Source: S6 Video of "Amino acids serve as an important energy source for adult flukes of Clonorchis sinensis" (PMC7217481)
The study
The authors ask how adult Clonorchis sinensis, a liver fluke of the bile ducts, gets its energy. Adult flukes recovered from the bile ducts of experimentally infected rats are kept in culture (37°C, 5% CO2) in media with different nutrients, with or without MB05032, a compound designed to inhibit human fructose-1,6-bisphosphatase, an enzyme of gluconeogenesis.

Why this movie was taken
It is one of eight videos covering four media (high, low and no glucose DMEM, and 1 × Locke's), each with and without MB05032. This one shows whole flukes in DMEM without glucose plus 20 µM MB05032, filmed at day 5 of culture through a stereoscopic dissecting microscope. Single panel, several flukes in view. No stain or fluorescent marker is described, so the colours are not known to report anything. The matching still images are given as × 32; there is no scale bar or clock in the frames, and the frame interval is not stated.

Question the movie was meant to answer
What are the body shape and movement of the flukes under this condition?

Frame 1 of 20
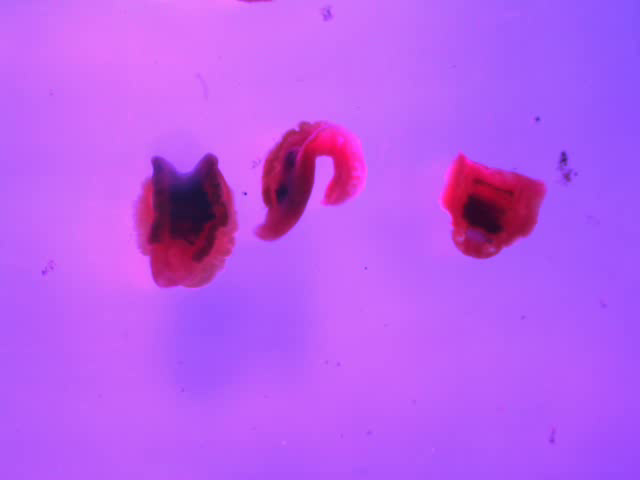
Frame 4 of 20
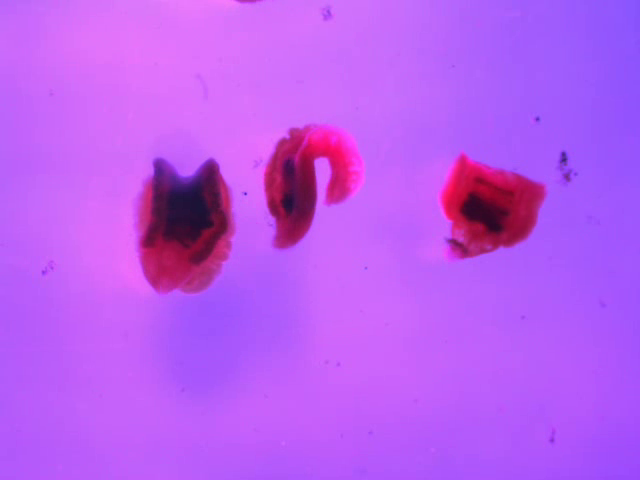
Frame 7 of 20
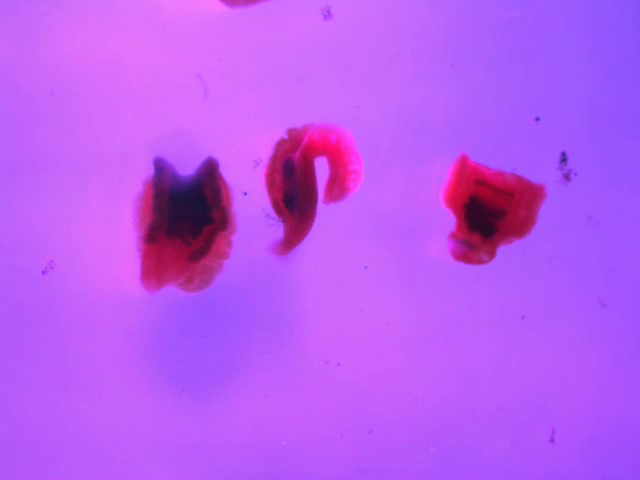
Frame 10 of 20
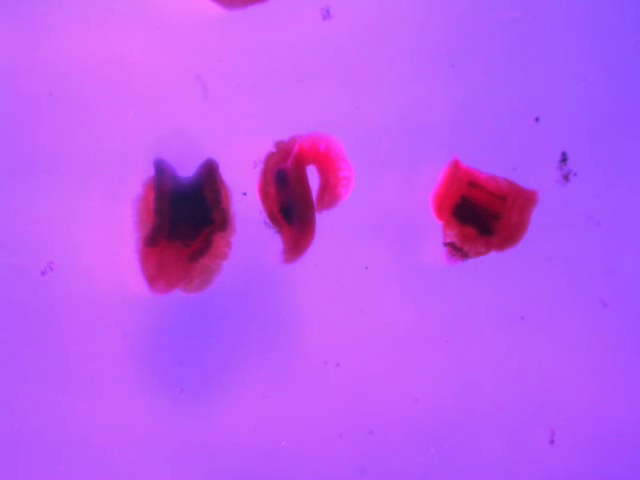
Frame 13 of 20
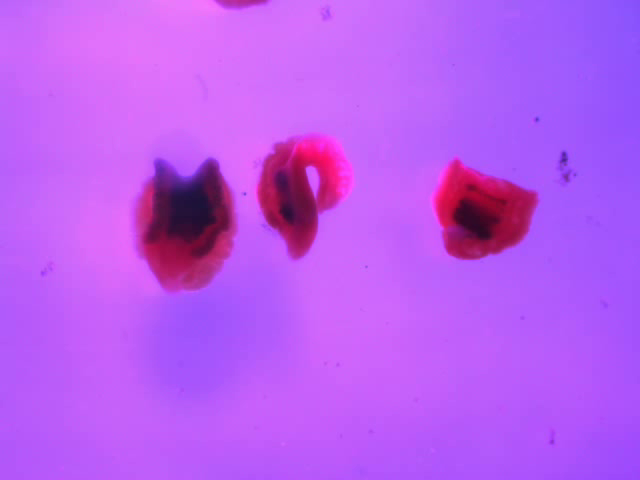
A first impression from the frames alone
Active ends and a persistently folded body coexist in every fully visible fluke. Each fluke moves one end while its hook, doubled fold or angular fold persists for the whole clip. Weaker contraction behind the ventral sucker is normal in trematodes, but that does not explain why the resting shape is folded and not flat. Held contraction, failed relaxation (relaxing muscle also needs ATP), osmotic or tegument damage, and regional loss of nerve control all remain possible. A local difference in fuel supply or ATP use is an interesting guess.

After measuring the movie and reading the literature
Treated liver flukes stay folded, tips still move
In one short clip, three of three liver flukes kept five days without glucose and with a drug that blocks sugar-making stayed bent or folded while one end kept probing, a variable look of weakening flukes that the paper already describes as stiffness, shrinkage and curling.

What cannot be shown comes first. Nothing here tests why the flukes are folded: there is no tissue stain, no relaxant, no ATP by region and no known frame interval. The claim kept is descriptive: in this clip 3 of 3 fully visible flukes stay bent or folded while one end moves. The folded part is nearly fixed in only 2 of 3.

Patch tracking gives the left horned back and right squared back 1.1 and 1.5 px per frame, with correlations of 0.99 or better, against 6.4 and 7.7 at their tips. The middle fluke's tip moves 8.2, but its hook moves 3.6, turns up to 36 degrees and tightens. Debris moves at most 2 px and the matcher passes an imposed-shift control, so this is the animals.

In the controls, 0 of 7 untreated flukes in S1, S5 and S7 stays folded. In S5, the same medium without inhibitor, both ends of 2 of 2 flukes move 10-17 px per frame. Folding is therefore not seen without treatment in these short clips. It is not the rule with treatment either: 4 of 12 treated flukes are folded through (3 here, 1 in S8, 0 of 3 in S2, 0 of 4 in S4 by eye). S4 flukes still lengthen and shorten as whole bodies.

The split by region is also variable. All 4 folded flukes show at least a twofold difference, as does one unfolded S2 fluke. S8's left fluke is nearly even and S2's lower-left fluke is reversed. A coarser length measure even put more change at the hind side in three treated flukes, and an untreated S1 fluke moves its front somewhat more (20.4 versus 12.2). So some front bias is normal.

The best account is uneven, graded loss of movement in failing flukes. Median survival in this arm is 5.9 days against 23.0, and a related fluke's scale has a grade for oral-sucker movement only. Glycogen falls under inhibitor in all four media at 24 h, even in high glucose, so fuel loss remains possible; toxicity does too, since the specificity test shown covers one other enzyme. Neither fuel nor toxicity is measured by body region.

The source paper reports stiffness, shrinkage and curling, pictures these three flukes in Fig 8G and blames fuel exhaustion. What remains is the region-by-region numbers from a handful of animals. Longer timed films with blind front and hind scoring, plus ATP by body half, would settle more.

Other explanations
None of the mechanisms below can be tested in these movies.
1. Fuel exhaustion with failed relaxation, about 35%. For: whole-fluke glycogen at 24 h falls from about 38 to 6 in no-glucose medium and from about 58 to 30 even in high glucose (read off Fig 7), so shrinkage in high glucose is not evidence against fuel loss, as my first draft said. Against: no ATP data, none by region, none at day 5.
2. Off-target or tegument toxicity, about 25%. For: effect in every medium. The specificity test shown compares only one other enzyme, rCsFbA-2, which is not inhibited (S2 Fig). Against: native FBPase is strongly inhibited in the range used, so the intended target is hit. No tissue images.
3. Regional fuel or ATP difference, about 5%. No test; S4 whole-body movement and S2 reversal count against a general front-hind rule.
4. Ordinary transient bending, about 10%. Against: 0 of 7 untreated flukes; a shortened S7 fluke opens by frame 4. Clips are short.
5. Passive doubling or sticking of a limp body, about 15%. Not excluded.
6. Stage drift or repeated frames: excluded.
Remaining probability: mixtures or unknown causes.

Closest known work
Nearest: PMC7217481 (source, opened): the same flukes, stiffness, shrinkage and curling reported. Left as new: only the region-by-region motion numbers.
PMC6329057 (opened): Opisthorchis felineus motility scale, 2 = reduced but entire body moving, 1 = only oral sucker moving, 0 = none. Same kind of regional loss; different species and drug, no folding in the passages read.
PMC8001094 (opened): motility scale; juveniles contracted and oval after praziquantel. Different stage and cause.
PMC3559784 (opened): muscle-development genes highly expressed in C. sinensis oral sucker; no motion or starvation test.
PMC11678916 (opened): C. sinensis viability assays; no such posture in the passages returned.
PMC7366562 (abstract only): praziquantel spastic paralysis; different trigger.

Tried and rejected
Speck centroid tracking failed its imposed-shift control and phase correlation returned exact zeros without a control; replaced by template matching that passed.
Whole-mask alignment did not separate treated from untreated: left and right flukes 0.92-0.93 versus S5 0.88 and 0.92. Normalised uterus-to-end variation also overlapped between groups, and in S2 top, S2 lower left and S8 left the hind side changed more than the front (steps 12.8 vs 4.7, 4.9 vs 1.6, 4.5 vs 3.0). This counts against a general rule.
S7 middle hind end was not trackable (below 0.8 in 13/19); S7 right was tracked at the front only. S4 was judged by eye from 8 of 20 frames.
In S1 top the front also moves more (20.4 vs 12.2), so some front bias is normal.
Literature searches found no regional paralysis under gluconeogenesis block in flukes; titles and abstracts only.

